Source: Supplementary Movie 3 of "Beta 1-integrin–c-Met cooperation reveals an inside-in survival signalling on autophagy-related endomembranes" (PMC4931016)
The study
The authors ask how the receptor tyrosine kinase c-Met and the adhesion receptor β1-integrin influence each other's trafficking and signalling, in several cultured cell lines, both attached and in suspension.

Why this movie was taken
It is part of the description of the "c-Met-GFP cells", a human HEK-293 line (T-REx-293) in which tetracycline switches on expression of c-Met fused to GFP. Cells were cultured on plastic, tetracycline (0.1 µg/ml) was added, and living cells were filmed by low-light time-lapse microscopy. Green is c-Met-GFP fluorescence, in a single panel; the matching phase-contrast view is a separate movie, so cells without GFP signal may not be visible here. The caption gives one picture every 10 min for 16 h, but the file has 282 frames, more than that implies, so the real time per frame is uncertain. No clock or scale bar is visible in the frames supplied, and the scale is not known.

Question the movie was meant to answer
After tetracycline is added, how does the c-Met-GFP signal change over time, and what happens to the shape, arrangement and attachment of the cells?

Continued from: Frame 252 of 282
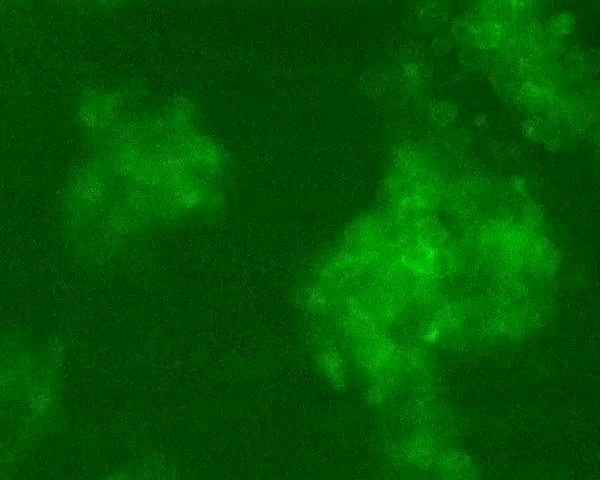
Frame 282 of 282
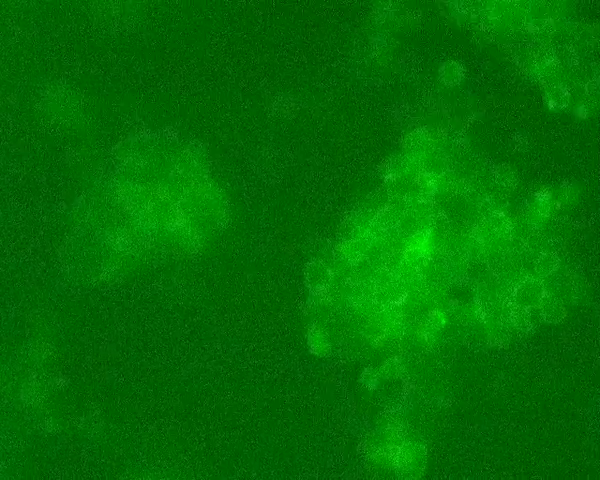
The c-Met-GFP aggregates end the movie cohesive, with a further fall in signal of roughly a tenth in the largest one. The smaller aggregate grows a rounded bulge at its upper corner, which pulls away from the bright mass and dims. In the phase-contrast view it is a large, granular swollen body that moves outward but still touches the aggregate's rim, so it has not floated off; it could be a dying cell or group.

Below the largest aggregate, the fluorescent stalk appears to break up, leaving a fragment and a rounded clump at its far end. In the phase view the stalk is still a continuous column of cells, so what breaks up is the fluorescence, not the tissue. The protruding lobe compacts into a bright sphere, then dims but stays attached.

Thin, elongated cells with almost no receptor signal meanwhile spread from the upper neck and the lower-corner group across cleared plastic. They are dimmer than the flat cells of the early induced sheet, so thinness alone probably does not explain their weak signal. These may be cells that express little c-Met-GFP and have kept or regained their grip; neither cause nor direction is shown.

The core's rimmed cell holds its ring at first, then becomes a compact bright patch. Shrinkage, overlap or focus could explain this, but internalization cannot be excluded. New rims resolve on the opposite flank, so membrane receptor is probably not lost generally.

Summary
In T-REx cells generally, tetracycline pulls the repressor off the promoter. c-Met-GFP is then transcribed, processed through ER and Golgi, and sent to the plasma membrane. Times are uncertain: frame 282 is about 16 h if the caption's duration holds, or 47 h at 10 min per frame.

Cells were indistinguishable from background at frame 1, although the matching phase-contrast movie shows a nearly continuous, spread sheet. Weak signal rose out of the noise at fixed sites from about frame 20 (1 or 3 h) and outlined a connected, uneven sheet by frames 41–45. A gap opened in the sheet from about frame 22 and widened steadily as signal grew. By frame 90 (5 or 15 h) the cells were clearly brighter and gathering into cords and clumps. Strands then parted and drew back, leaving rounded fluorescent aggregates by frame 219 (12 or 36 h). Rounded cells carried rims, probably membrane receptor. Signal summed over the field levelled off at about frames 141–181, then fell. Aggregates mostly held together, while dim cells in the phase view still bridged them or spread on cleared plastic. Cell-cell cohesion probably outcompeted grip on the plastic; whether c-Met or β1-integrin set that balance is unknown.

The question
The movie answers this partly. c-Met-GFP signal rises from undetectable (frame 1) to weak and patchy (frames 20–45), then clearly brighter (frame 90). Its sum over the field levels off at about frames 141–181 and is roughly a third lower by frame 282, partly because cells and focus shift. The largest aggregate, whose area is steady, loses almost a fifth of its signal between frames 221 and 282. Background shifts, focus, piling and possible bleaching prevent measurement of receptor amount. The cells change from a sheet with a widening gap (frames 22–72) to cords (frames 90–108), then aggregates of rounded cells (frames 142–219). Attachment weakens in most cells: edges retract, strands recoil and cells pile up. Full detachment is rare in view: the late fluorescent stalk breaks up and a bulge separates from the bright mass, but the phase view shows cells still joined there. There is no uninduced control, so the movie cannot show that c-Met caused this. The first retraction is seen while signal is absent or barely detectable.

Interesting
First, the strand beside the large gap parted at its lower end and recoiled into a clump (frames 108–142). This suggests the cords carry contractile tension, with contacts stronger than adhesion. In other cells, partial loss of adhesion triggers actomyosin remodelling that drives further rounding (PMC10165398). I am moderately sure of tension, but unsure of any c-Met role. Laser cutting, blebbistatin, a c-Met kinase inhibitor and uninduced or GFP-only cells would test it.

Second, late on, the cells that are flat and elongated in the phase view have almost no c-Met-GFP signal, less than the flat cells of the early sheet, while the bright cells are rounded in aggregates (frames 219–282). High receptor may go with lost grip, but I have low to moderate confidence, because thin cells look dimmer and stressed cells may simply be brighter. Sorting cells by GFP level and measuring adhesion and surface β1-integrin would test it.

Third, some membrane-like rims persisted or reappeared late (frames 172–282), so some receptor probably stays at the surface. The absence of visible internal puncta here means little: the paper's confocal movie of this line shows both membrane outlines and many receptor-bearing vesicles. Confocal imaging with surface labelling and endosome markers through the same time course would show the balance.

